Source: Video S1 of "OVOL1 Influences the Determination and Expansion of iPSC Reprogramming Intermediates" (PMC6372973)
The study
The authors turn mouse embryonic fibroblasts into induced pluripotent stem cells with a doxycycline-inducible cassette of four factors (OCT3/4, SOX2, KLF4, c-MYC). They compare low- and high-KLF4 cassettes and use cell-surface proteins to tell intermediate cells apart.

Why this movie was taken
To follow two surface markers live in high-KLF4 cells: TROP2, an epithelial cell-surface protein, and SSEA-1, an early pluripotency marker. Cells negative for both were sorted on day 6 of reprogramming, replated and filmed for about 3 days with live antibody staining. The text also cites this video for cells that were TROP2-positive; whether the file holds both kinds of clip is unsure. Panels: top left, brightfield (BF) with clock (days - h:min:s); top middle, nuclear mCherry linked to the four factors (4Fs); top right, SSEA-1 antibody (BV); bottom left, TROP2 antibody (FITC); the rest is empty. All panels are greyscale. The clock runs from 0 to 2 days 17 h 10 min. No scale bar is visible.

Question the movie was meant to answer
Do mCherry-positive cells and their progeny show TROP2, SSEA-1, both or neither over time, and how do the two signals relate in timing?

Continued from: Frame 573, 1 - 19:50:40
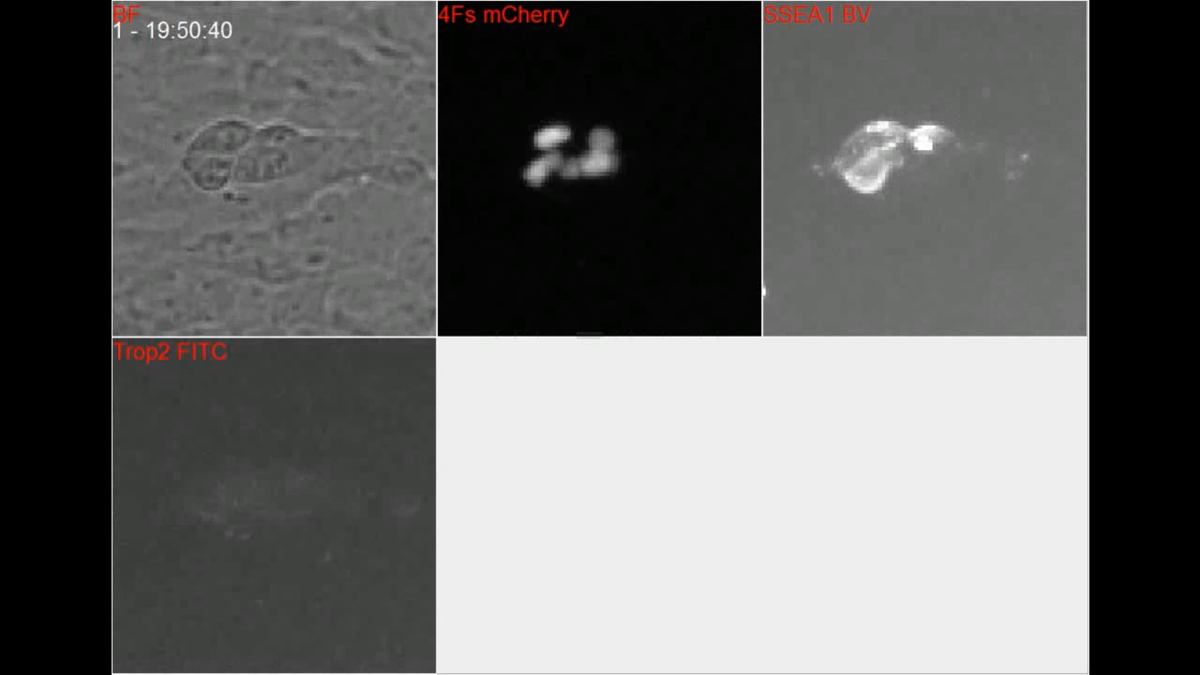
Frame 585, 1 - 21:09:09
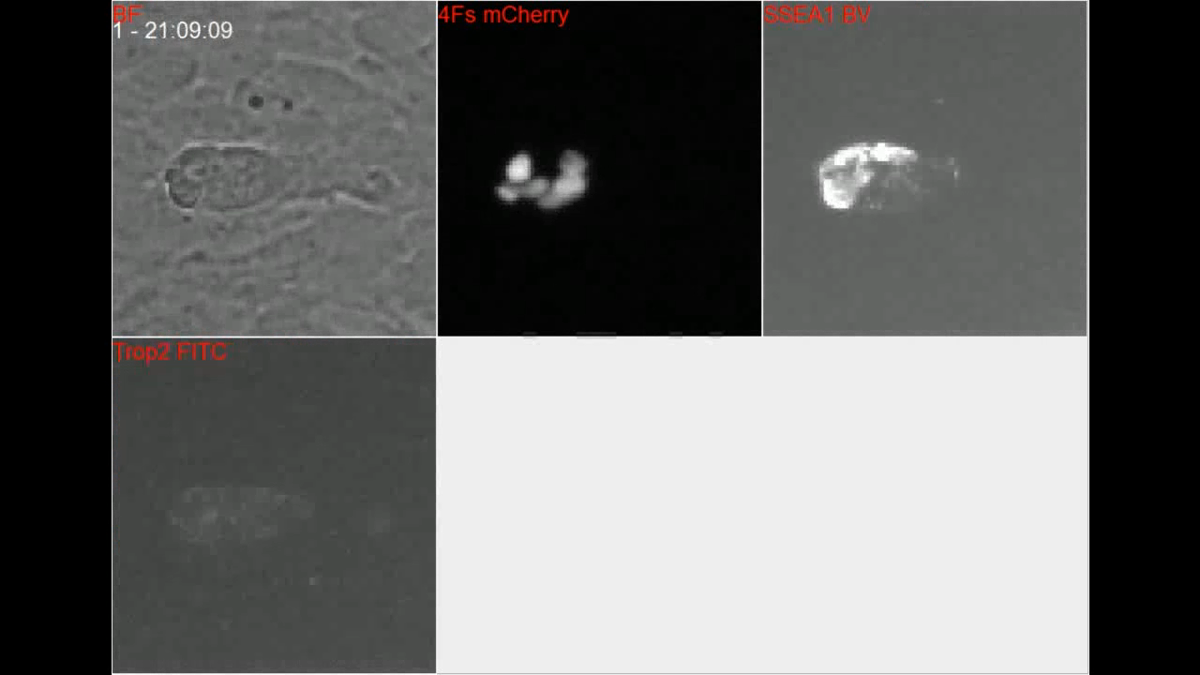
The family is compacting into a smoother, shared mass, as individual cell bulges and internal borders become hard to see. This fits cells tightening their contacts, as epithelial-type reprogramming colonies do in other work, though a focus change could also hide borders.

All cells keep the cassette on. The elongated mCherry signal at the outer end now resolves into two unequal lobes, making about six nuclei, the number expected after the two earlier mitoses; the lobes are probably the sisters from the later one. The nucleus above them becomes rounder and brighter, perhaps by turning or early mitotic condensation, but no division is seen.

SSEA-1 joins into an arc along the upper edge while the outer cell's rim becomes patchier. The bright attached body merges into this arc, favouring cell-bound epitope over debris. The opposite end stays SSEA-1-poor with scattered puncta.

The faint, granular TROP2 haze follows the whole cluster. After a longer gap in imaging its background had stepped up by about a quarter, so some fresh antibody was probably added, and the haze may now include newly labelled surface TROP2 as well as internalised antibody.

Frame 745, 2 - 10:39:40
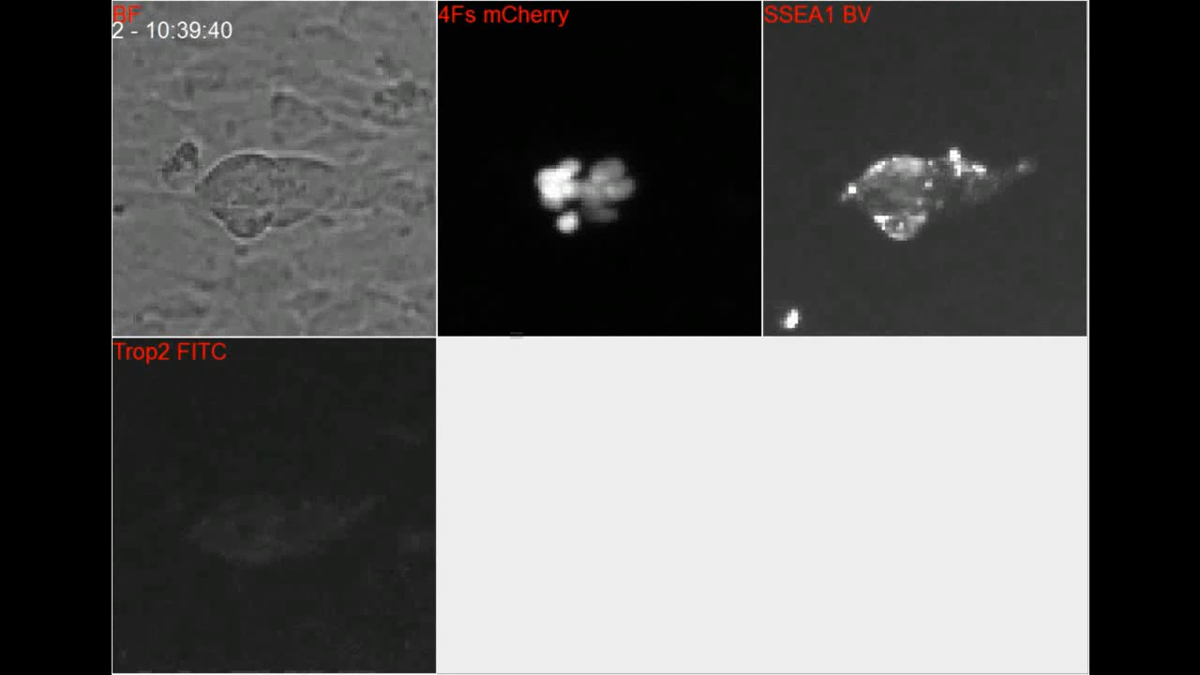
The family expands through a burst of mitosis while keeping the cassette on. At 2 - 01:09 mCherry of one cell at the SSEA-1-poor end spreads into a diffuse halo, as expected after nuclear-envelope breakdown, and by 2 - 01:39 the halo is wider and involves that whole end, while the cells draw into a rounder mass. At the next time point the cluster already holds roughly eight small nuclei, so more than one cell probably divided at nearly the same time. SSEA-1-poor relatives are therefore still cycling. The cells then re-spread into a tapered colony, with dimmer mCherry toward the taper, perhaps from lower expression or focal depth.

SSEA-1 first gathers into a bright cap over the cells at the blunt end, then breaks into puncta and patches around them, and beads extend along the taper. Membrane rearrangement, antibody patching and uptake could all contribute; loss of epitope is not shown.

TROP2 regains visible edges from about 1 - 22:39, including around the SSEA-1-rich end, and its signal over background about doubles by the mitoses before it dims again. This followed the probable antibody addition, so the earlier fading was at least partly poor labelling. The family still carried surface TROP2 alongside SSEA-1 at that point; its later fading remains ambiguous.

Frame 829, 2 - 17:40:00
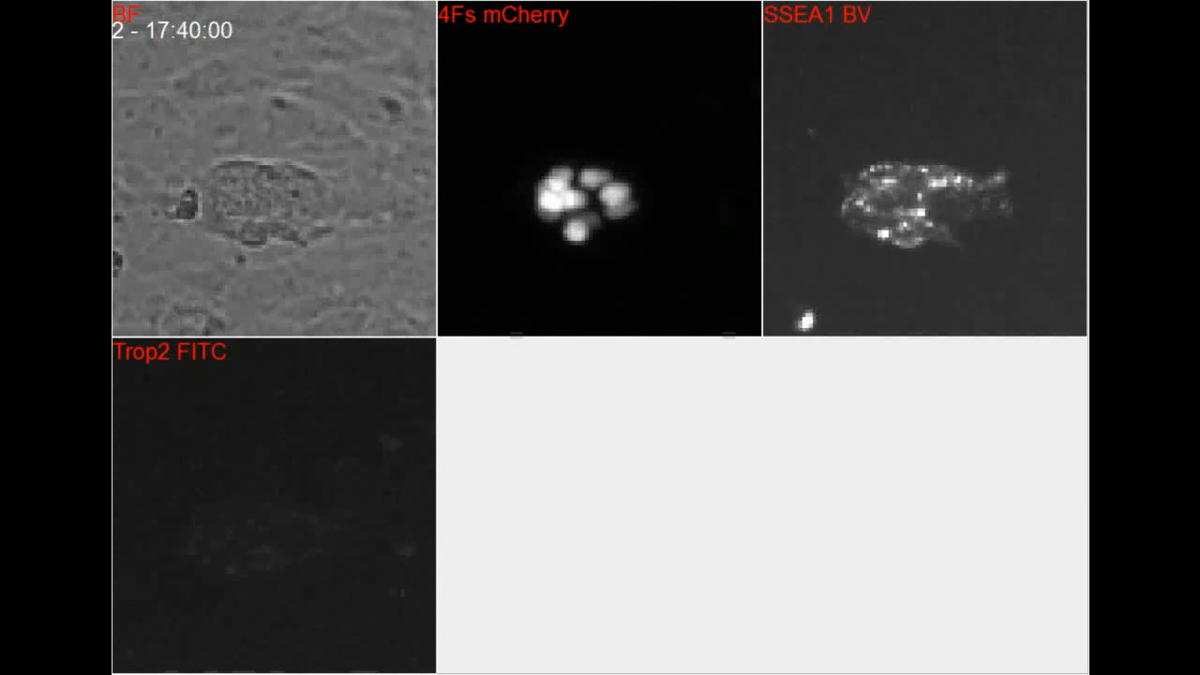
The family is between divisions, rebuilding its packing after the mitotic burst. About nine mCherry nuclei persist and no new mitosis is evident. Nuclei toward the taper brighten and separate over the first two hours, then hold steady, so their earlier dimness was probably focal depth, overlap or post-mitotic recovery, not stably low cassette expression; one lower nucleus stays dim. The colony becomes blunter, and one lower cell bulges from the shared mass with a thin process, perhaps loosening its contacts.

SSEA-1 breaks from broad patches into finer puncta across the blunt end, while the opposite end carries mainly beaded edges. The bright attached body persists on the upper edge until 2 - 17:10 and is gone half an hour later, which favours sudden detachment over gradual uptake. Continued antibody clustering and internalisation fit the finer puncta, so epitope loss is not shown.

TROP2 fades to faint granules. The family thus went from double-negative to TROP2, then both, but whether SSEA-1-positive cells later lose TROP2 remains unresolved.

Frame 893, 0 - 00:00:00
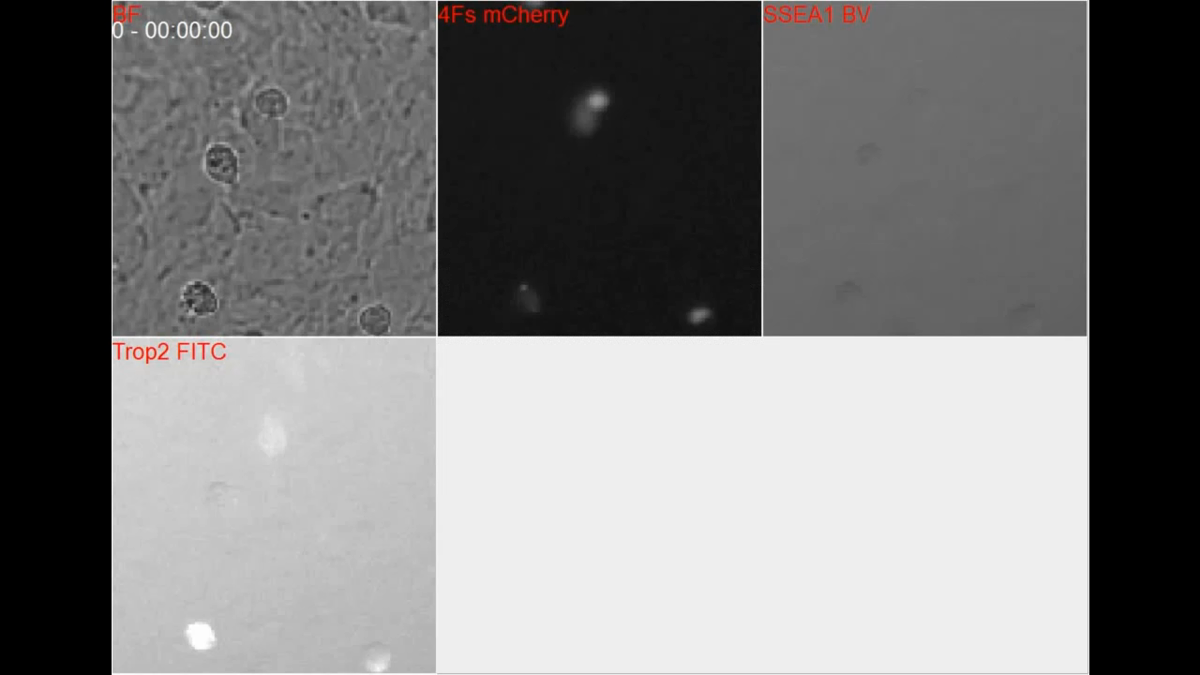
The movie now turns to a different starting state: a title card introduces cells sorted as TROP2-positive on day 6, and the clock restarts, so these are not descendants of the earlier family. The file therefore holds both kinds of clip. Four rounded cells sit on a spread, fibroblast-like layer, probably replated recently and not yet re-anchored.

Three of them carry both mCherry and surface TROP2, visible even above high free-antibody background, unlike the double-negative founder at its start. None shows SSEA-1; several appear as faint shadows, probably where they displace fluorescent medium. The epithelial marker is thus present without detectable SSEA-1, matching the order seen in the first family.

Factor and TROP2 levels do not track each other: the brightest TROP2 cell has dim mCherry. It is granular and evenly filled, so nonspecific antibody uptake by a dying cell is possible. The fourth, also granular, lacks clear mCherry and TROP2, perhaps dying or a sorting contaminant.

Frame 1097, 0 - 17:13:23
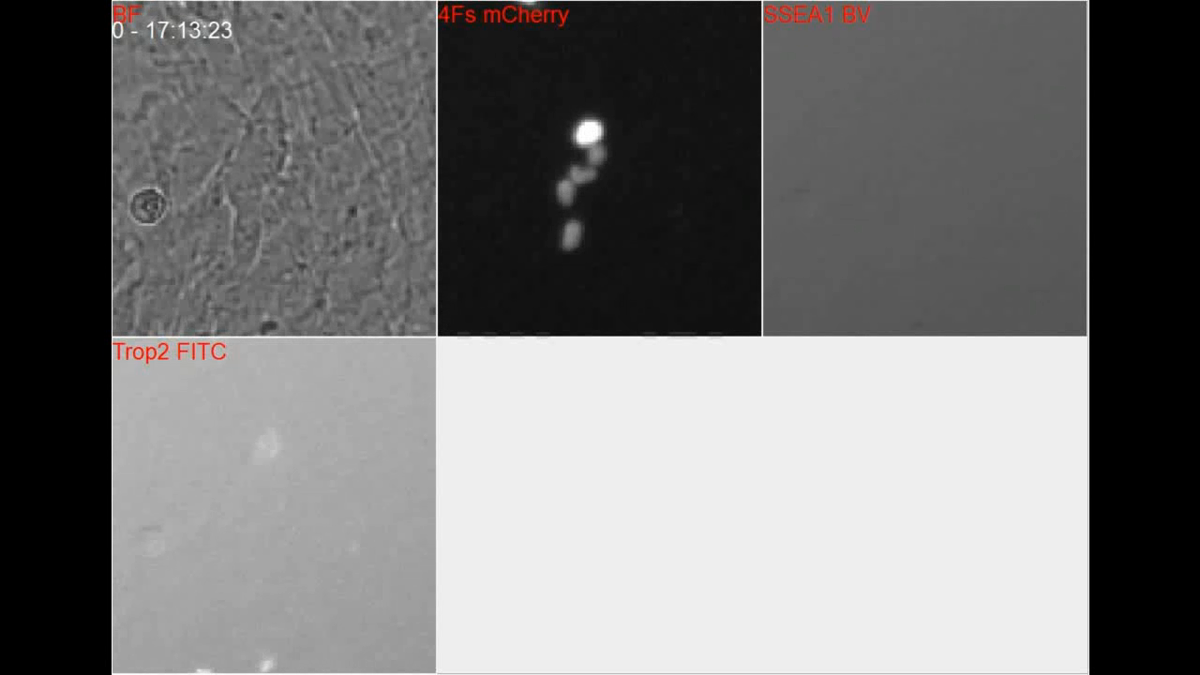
The TROP2-positive cells re-anchor, then multiply with the cassette on and still no detectable SSEA-1. By 3 h TROP2 outlines elongated bodies instead of round ones, so the cells have spread on the layer beneath. The upper cell of the start holds at least two overlapping mCherry signals; three nuclei lie in a row by about 3 h 42 min, from separation of overlapping cells or a division whose nuclear-envelope breakdown was not caught.

At 13 h 43 min the lowest of the three shows diffuse mCherry, as after nuclear-envelope breakdown, and at 14 h 13 min the middle one does beside the lowest cell's two new nuclei; five nuclei follow by 14 h 43 min. Two of the three cells thus divided half an hour apart, while the third stayed undivided and its mCherry rose strongly, suggesting higher cassette expression or a rounder nucleus.

TROP2 becomes faint and patchy, clearest over that bright nucleus. Spreading, dilution by division and antibody loss could explain this, so lasting downregulation is unproven. The granular, brightest TROP2 cell never spread and had broken into a patch of dark granules by about 9 to 10 h, while its TROP2 signal stayed intense. It was therefore dying, and antibody trapped in a dead cell probably explains much of that brightness. The cassette-negative fourth cell also stays round.

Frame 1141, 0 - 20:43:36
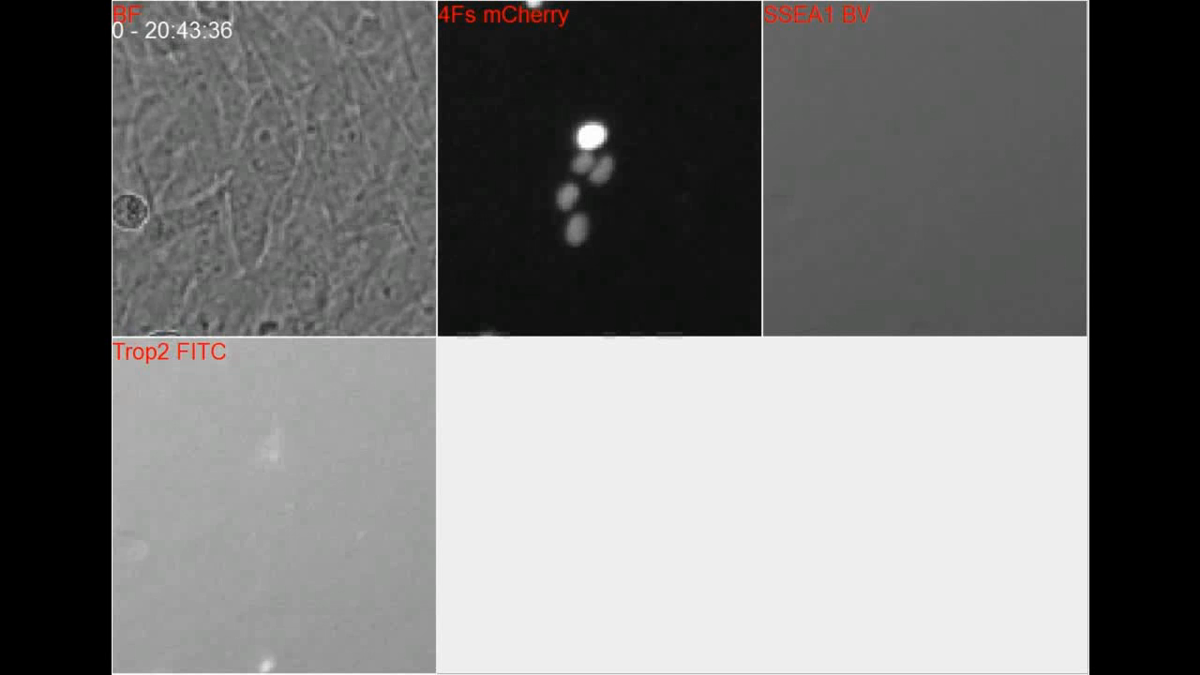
The TROP2-positive family is between divisions, with its cells re-spreading and rearranging while all five keep the cassette on. The four dimmer mCherry nuclei become smoother ovals, as expected when nuclei expand after mitosis. The two nearest the bright one slide together, overlap at about 19 h and then lie side by side, so these cells are still mobile within the group. Which is which cannot be followed through the overlap. The bright nucleus stays undivided and far brighter than its neighbours, so its high mCherry is sustained rather than a brief mitotic condensation.

TROP2 is now detectable mainly as a fading, granular patch beside that nucleus, drawn out into a taper, which fits a spread cell body. The grains may be antibody that has clustered or been internalised, so loss of TROP2 expression is not shown. SSEA-1 remains undetectable: nearly 21 h of factor and TROP2 history has not brought it on here. The cassette-negative round cell still fails to spread, favouring a dying cell.

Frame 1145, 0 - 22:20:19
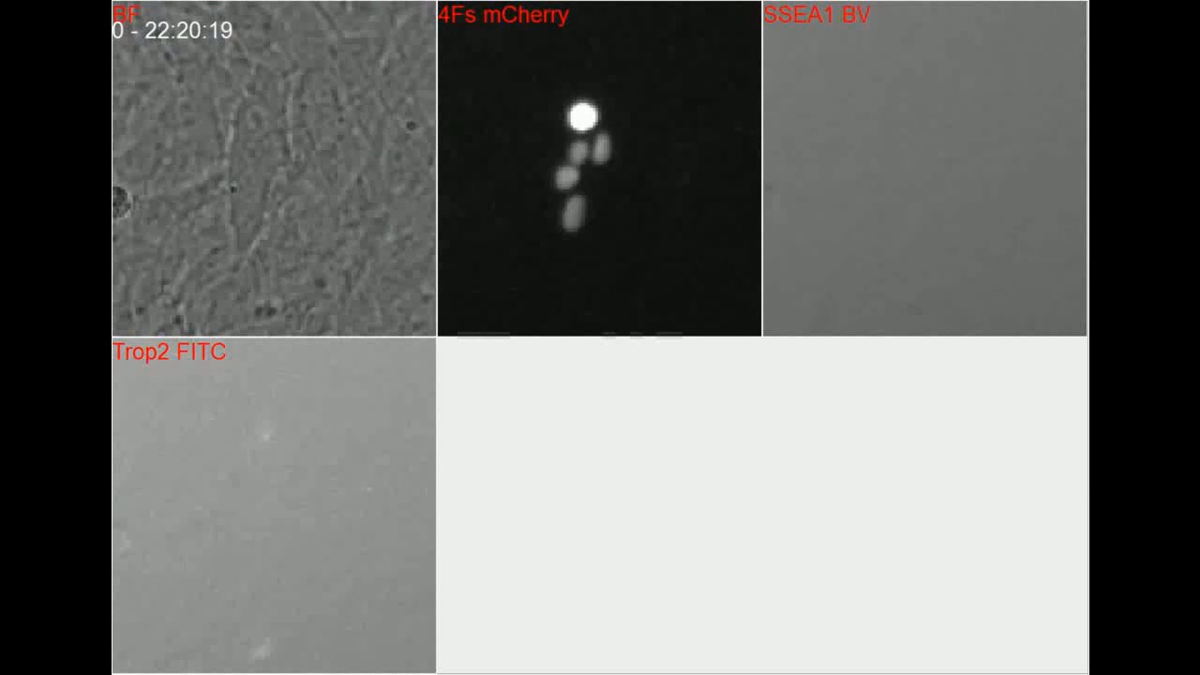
The TROP2-positive family stays in interphase, with all five cells keeping the cassette on. Most of their apparent displacement is shared with the layer beneath, so the field was shifted. Only small real moves remain: the strongly mCherry-positive nucleus becomes more circular and pulls slightly away from the neighbour below it. That cell may be rounding, perhaps ahead of mitosis, but turning or the accompanying focus change could look the same.

After a gap in imaging at the same clock time as in the first clip, SSEA-1 background rises by about a fifth while TROP2 background falls by about a tenth, so medium was probably exchanged. The cells remain without SSEA-1. If fresh SSEA-1 antibody came with the exchange, shortage becomes a poorer explanation for its absence, although binding may need more time.

TROP2 shrinks to a small granular spot beside the bright nucleus, probably clustered or internalised antibody; removal of free or loosely bound antibody could add to this. A second TROP2 spot, at the lower edge, matches dark granules without mCherry, more likely nonspecific binding to dead-cell remnants than epithelial character.

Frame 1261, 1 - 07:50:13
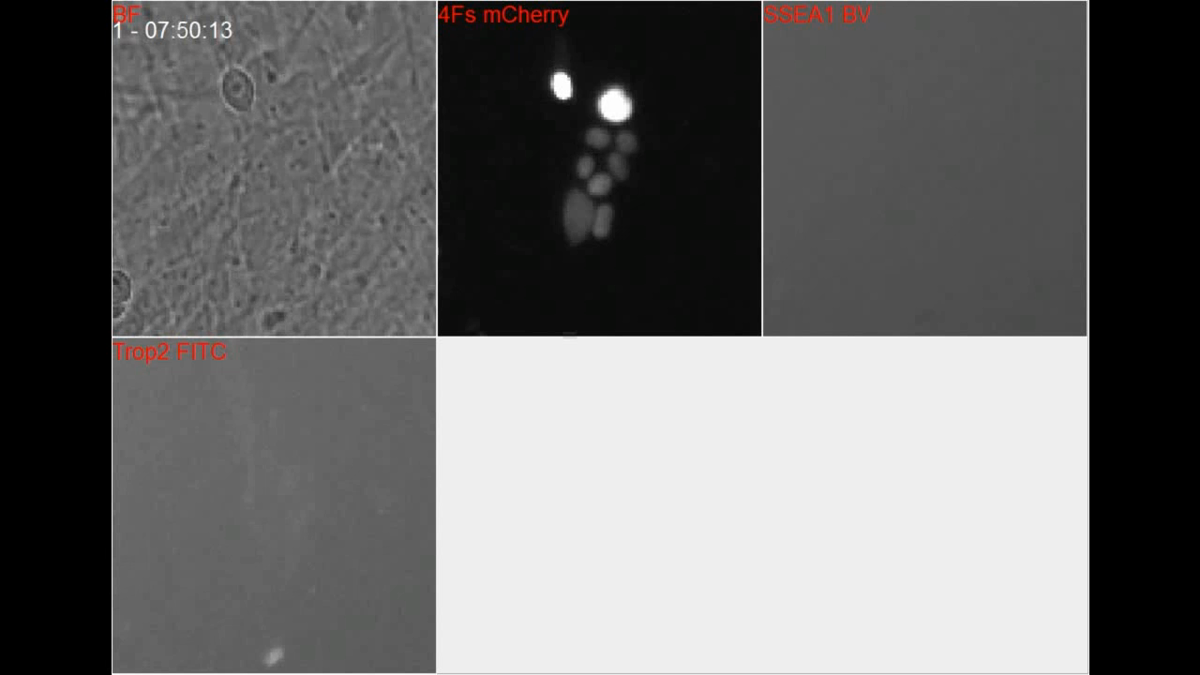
The dim-mCherry cells pass through another, less synchronous round of division, while their strongly mCherry-positive relative does not divide. Diffuse mCherry halos, as after nuclear-envelope breakdown, appear in turn at about 24 h 20 min, 25 h 20 min and 27 h 50 min, each followed by two small nuclei, and a new halo replaces a lower nucleus at 31 h 50 min, so the last of the four is probably in mitosis. Cycles thus range from roughly 10 to 18 h. The bright nucleus only changes shape, so its rounding was not a prelude to mitosis. In other work the same four factors drive some cells into arrest or senescence through p53, p21 and Ink4a/Arf (PMC5847859); an unusually high factor dose could do so here, but that is a guess.

A second intensely mCherry-positive cell migrates in from outside the field and closes on the family. Its sharply outlined oval body suggests weak spreading; its ancestry is unknown.

SSEA-1 remains undetectable through this further generation. The granular TROP2 spot disappears, but a faint haze and streak emerge near the family and newcomer as background falls, so some surface TROP2 may persist.

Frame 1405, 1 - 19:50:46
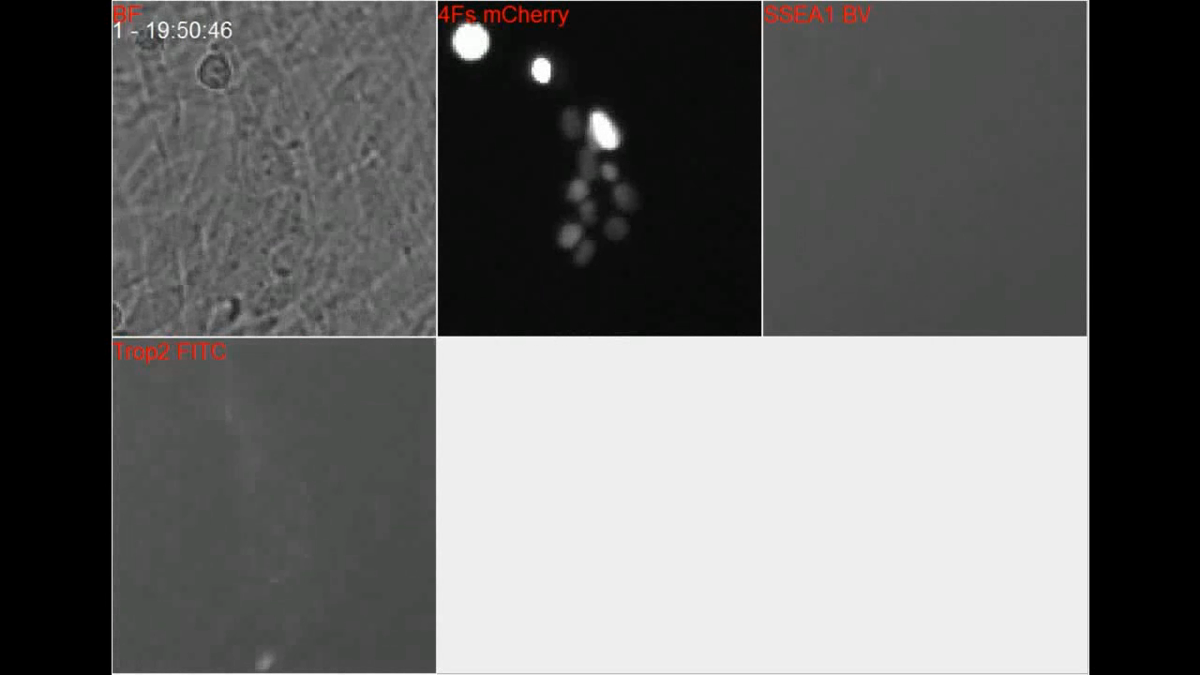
The dim-mCherry cells keep proliferating asynchronously without detectable SSEA-1. The earlier mCherry halo gives rise to two compact, separated nuclei by 32 h 20 min, completing that division. A new round begins with further halos, as after nuclear-envelope breakdown: one near the group's lower end at about 38 h, followed by two nuclei, and another beneath the bright nucleus at about 41 to 42 h, replaced by compact signals half an hour later. About nine dim nuclei are now visible; overlap could hide another. They spread more loosely, so the group does not show the tight packing of the first family.

The strongly mCherry-positive nucleus elongates but still does not divide. The bright newcomer stretches alongside the family, then rounds up by about 40 h and draws away by 42 h, so its approach has not ended in joining. Another intensely positive, rounded and granular cell appears near it at about 39 h; poor adhesion or stress is likely for both.

TROP2 shows faint streaks along the newcomer and family, clearest near 40 h, then weakens again. Some surface TROP2 probably persists, but falling background prevents a claim of downregulation.

